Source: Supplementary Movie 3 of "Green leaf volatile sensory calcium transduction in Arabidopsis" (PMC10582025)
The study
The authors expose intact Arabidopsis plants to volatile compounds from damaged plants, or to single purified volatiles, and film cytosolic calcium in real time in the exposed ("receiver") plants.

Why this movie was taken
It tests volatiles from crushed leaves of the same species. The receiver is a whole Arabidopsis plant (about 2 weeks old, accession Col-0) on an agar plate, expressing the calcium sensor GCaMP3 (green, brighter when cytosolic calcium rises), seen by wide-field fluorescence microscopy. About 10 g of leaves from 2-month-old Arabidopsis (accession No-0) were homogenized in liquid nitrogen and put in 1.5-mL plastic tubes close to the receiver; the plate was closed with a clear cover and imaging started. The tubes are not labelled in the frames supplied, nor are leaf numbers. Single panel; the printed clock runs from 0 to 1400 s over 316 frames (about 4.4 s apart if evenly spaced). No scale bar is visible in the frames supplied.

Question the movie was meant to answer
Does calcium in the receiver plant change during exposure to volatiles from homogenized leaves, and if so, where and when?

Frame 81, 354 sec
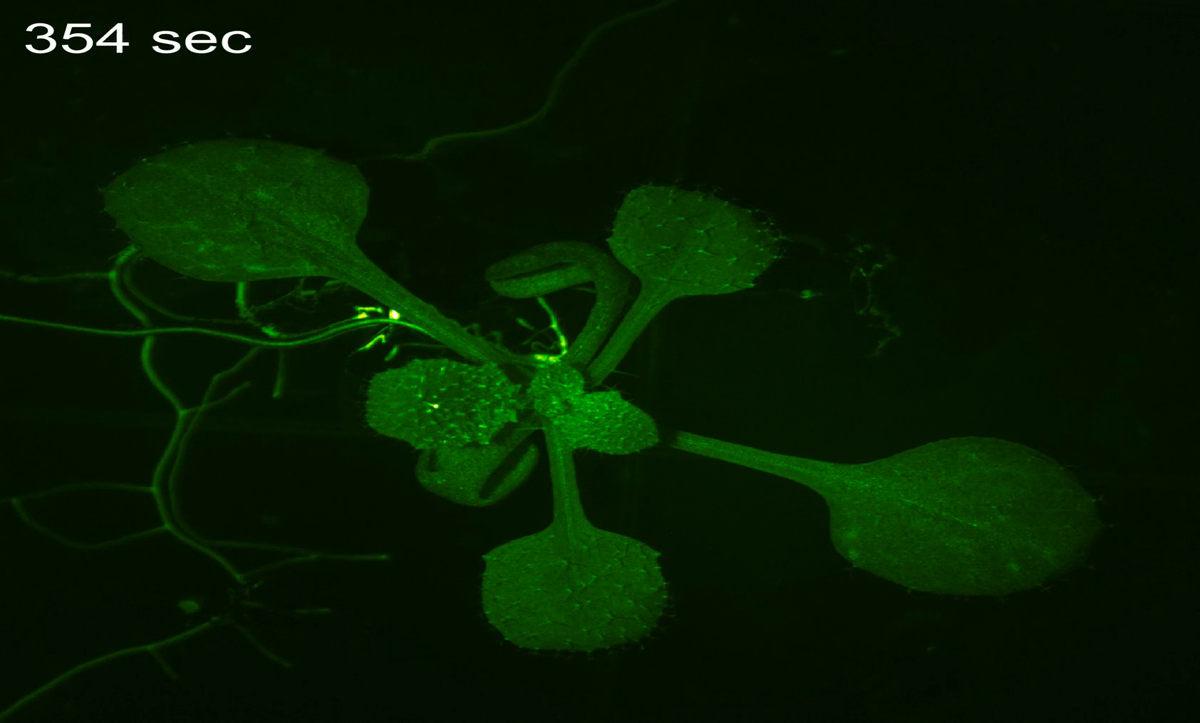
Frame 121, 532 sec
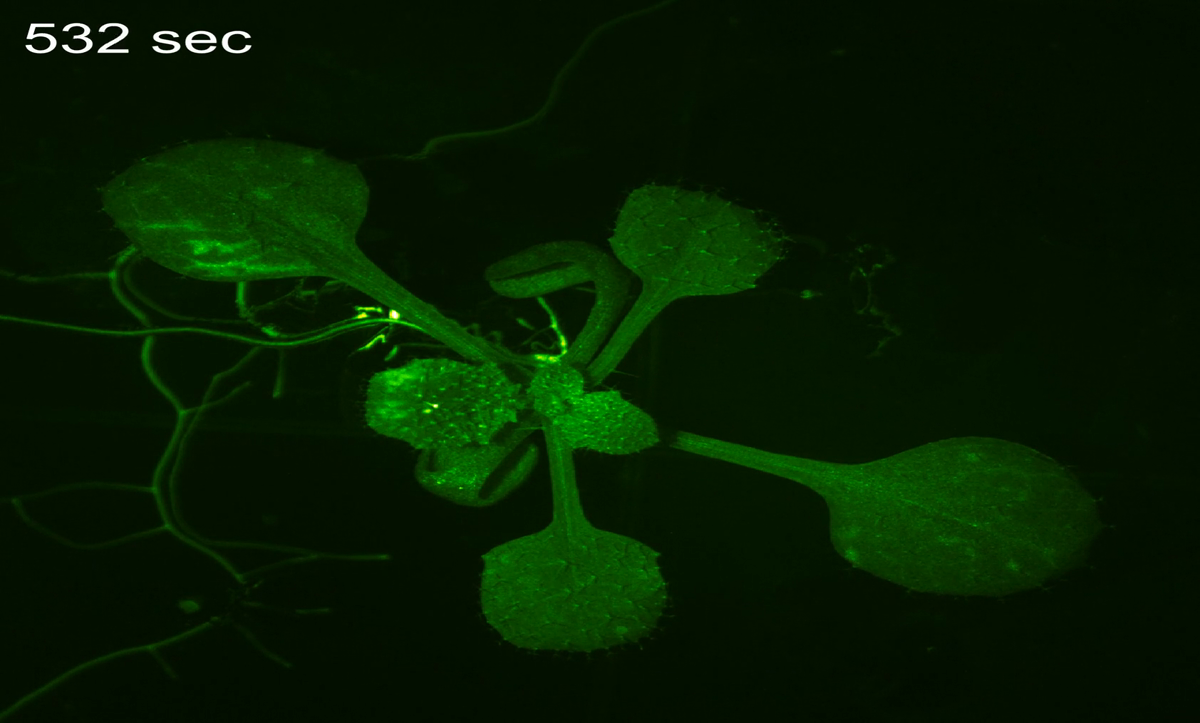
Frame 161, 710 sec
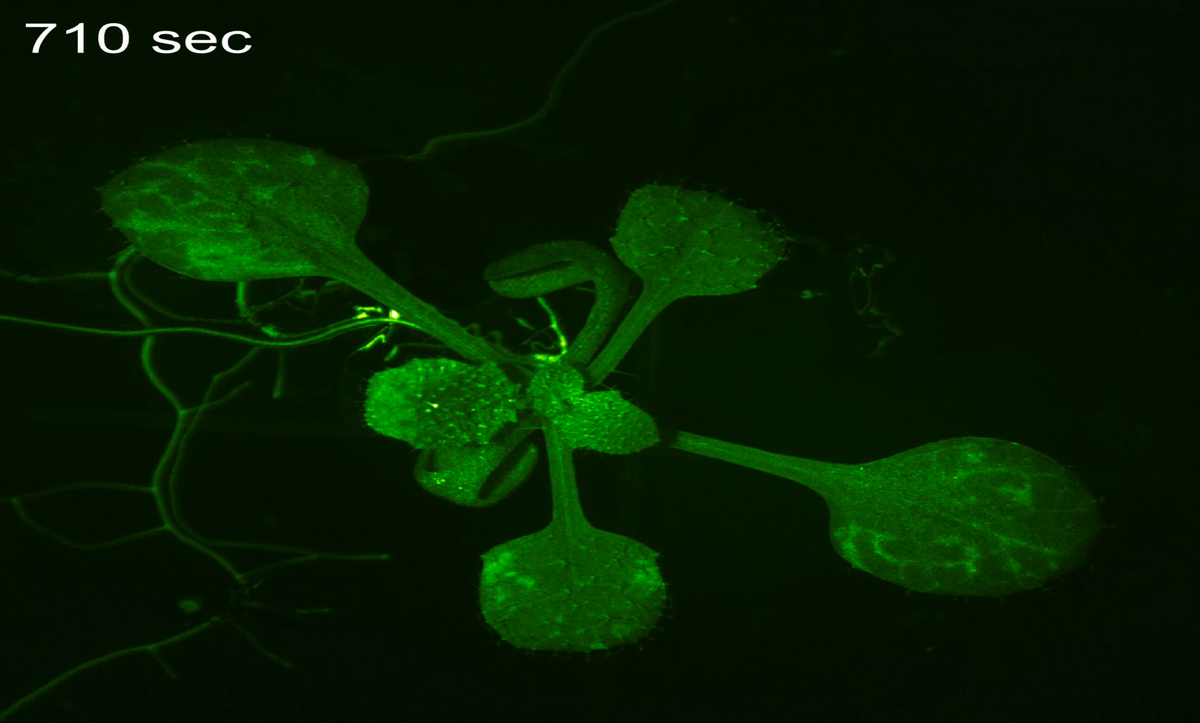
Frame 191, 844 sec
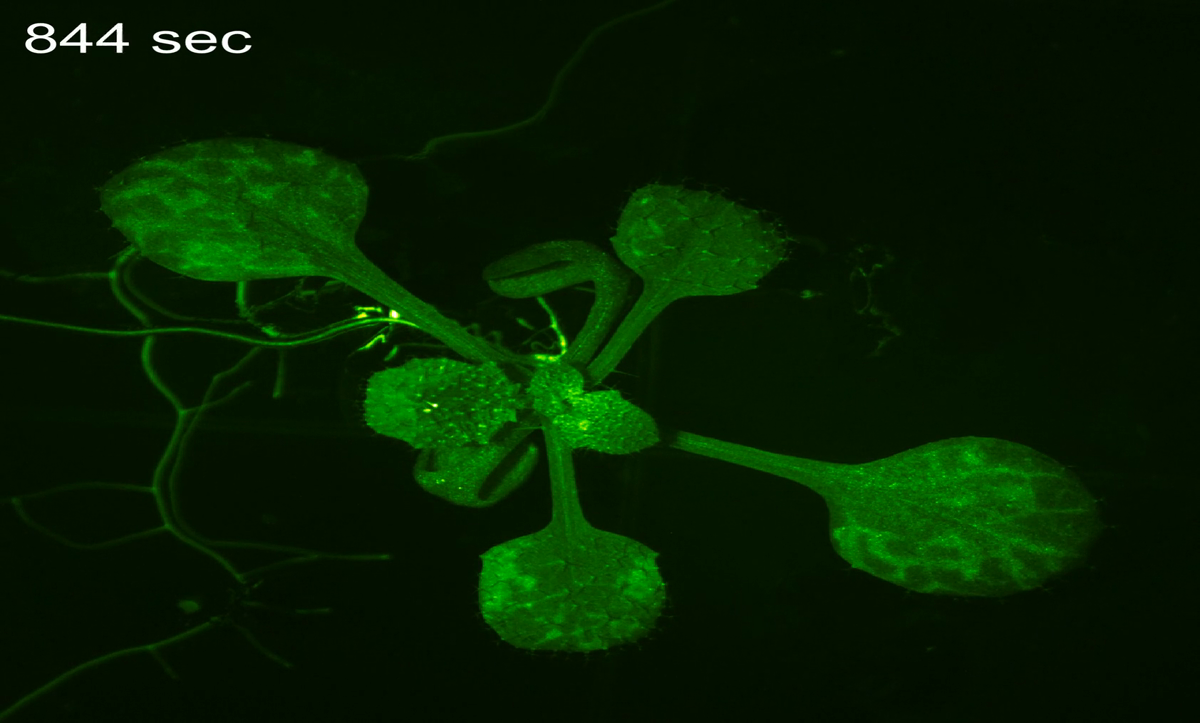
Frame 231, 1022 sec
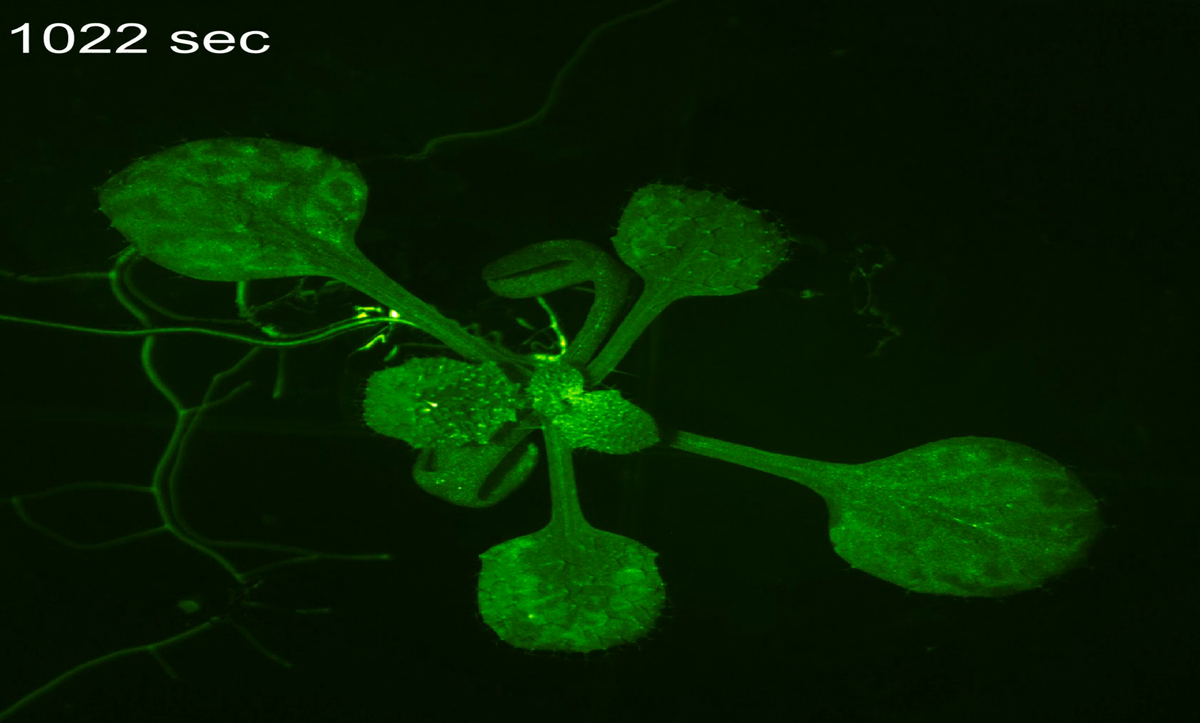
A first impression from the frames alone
Curved streaks join into a mesh around dim islands that fill later. Seen: thin curved streaks hold their positions for minutes, broaden into a mesh around dim islands, and most islands then fill. A uniform gas meeting a uniform sheet would not draw such a stable geometry. Established: veins divide the leaf interior and stomata can open patchily. Inference: the mesh could mark tissue along minor veins, air-space compartments with open stomata, or cells near them with greater sensitivity. The fixed pattern may be a map of gas entry.

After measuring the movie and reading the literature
Calcium lights a vein-like net before the gaps
In both large leaves of one thale cress plant exposed to vapour from crushed leaves, calcium rose first along a fixed net that looks like the vein network, and most of the dim islands between filled one to three minutes later; whether the net really is the veins is untested.

The movie shows one Arabidopsis plant whose calcium rises during exposure to vapour from crushed leaves. The first reader saw streaks that stay in place, join into a mesh and fill. That is right in both large leaves. The pattern at frame 163 is recognisable from frame 127 to 217 (correlations 0.50-0.96), absent in the quiet baseline, and not due to drift, saturation or repeated frames. Sixteen of 18 islands fill later, and tissue 0.3 mm from the mesh lags it by two to three minutes. The third, lower leaf is patchier.

Whether the mesh follows veins is not settled. The needed test, the leaf's own vein map, is not in these files. As a substitute I compared onset time with bright ridges present before the response. Early tissue tends to lie on them in both large leaves (rho about -0.2). With corrected crops in other movies the same holds in the large leaf of Movie 5 (pure Z-3-hexenal, rho -0.11) but not in its small leaf or in either tomato-vapour leaf of Movie 4. So 3 of 6 leaves agree, weakly. A stricter filter for long ridges supported none of the four, although it mostly kept leaf edges and midribs. By eye, all four show thin lines or polygons before filling.

The tissue reporters help. The vascular line shows a polygonal vein net. The mesophyll line shows the reverse, bright islands between dark veins. The net in the general reporter therefore probably includes vein-associated cells the mesophyll line misses. Dose and reporter differ together, so this is inference.

The 'map of gas entry' remains possible but less likely. Stomata matter, since closing them slows the response, yet leaves that cannot close their stomata still show a net with dim islands. Vein-bounded air compartments should light as islands first. No apertures were mapped here. I favour vein-associated tissue leading, at about 55%; why it would lead is untested.

The paper prints this mesh in Fig. 2b and similar nets in Figs 6c and 8a, but plots leaf or region averages. Its control with hpl1 leaves, which emit little of the aldehydes, shows almost no response. The order within one leaf is not described in what I read. Volatile-triggered midvein calcium and wound waves leaving veins are known. What remains new is the net-then-island order and its timing, seen in two leaves: a new case of a known kind.

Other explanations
1. Patchy entry through stomata or air compartments ('map of gas entry'), about 25%. FOR: closing stomata slows the response (Fig. 8); confocal images show guard cells first; some early spots here are blobs, and the third leaf is mostly blobs. AGAINST: compartments bounded by veins should light as islands with dark borders; here the borders light first. In Fig. 8a, slac1-2 leaves that cannot close their stomata still show a bright net with dim islands. No stomatal aperture was mapped in this leaf: untested.
2. Messenger moving within the vein net, then outward, about 12%. FOR: inward lag. AGAINST: early segments appear in separate places, midrib late, and an isolated exposed leaf sent no signal to others (text of Fig. 5). The net-to-island step may still be diffusion or a cell-to-cell wave; not separable here.
3. Artefact of expression, thickness, drift or focus, under 5%. Normalised by F0, absent in baseline, drift under 0.5 px.
4. Other or mixed, remainder.

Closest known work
PMC10582025 (source, opened): nearest. Same movie; prints the net and vein/mesophyll reporters. Left as new: net-first, island-later order within one leaf, with its timing.
PMC13323021 (2026, passages opened): insect-damage volatiles raise calcium in the midvein of GCaMP3 receivers, needing GLR3.3/GLR3.6. Same: volatile-triggered, vein-centred rise. Differs: midvein, no island filling, no green leaf volatiles; here the midrib is late.
PMC9586480 (passages opened): wound-triggered waves emanate from the vasculature and slow, consistent with amino-acid diffusion. Same: vein then surrounding tissue. Differs: wound; local speed 7.5-11.8 um/s vs an apparent 1-2 um/s here.
PMC3779832, PMC7332885 (abstracts only): uneven leaf gas exchange and stomatal pores; no calcium or volatiles.

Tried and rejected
First crops cut the leaves in the main movie and in Movies 4 and 5; redone with whole leaves. The earlier results for Movies 4 and 5 (rho -0.15, 0.00, -0.06, +0.12) are superseded. Redone: baseline ridges support 1 of 4 leaves, late ridges 2 of 4 at the 0.4 threshold (one of these, Movie 5 large leaf, fades at 0.8), long-ridge filter 0 of 4. The mesophyll reporter's onset test was flat (rho -0.06, null sd 0.03), so its 'reversed' pattern rests on the images. Movie 10's rho -0.38 is expected from its vein-enriched reporter and serves only as a check of the method. Inward speed not taken as a wave speed. Drift, repeats and saturation rejected.

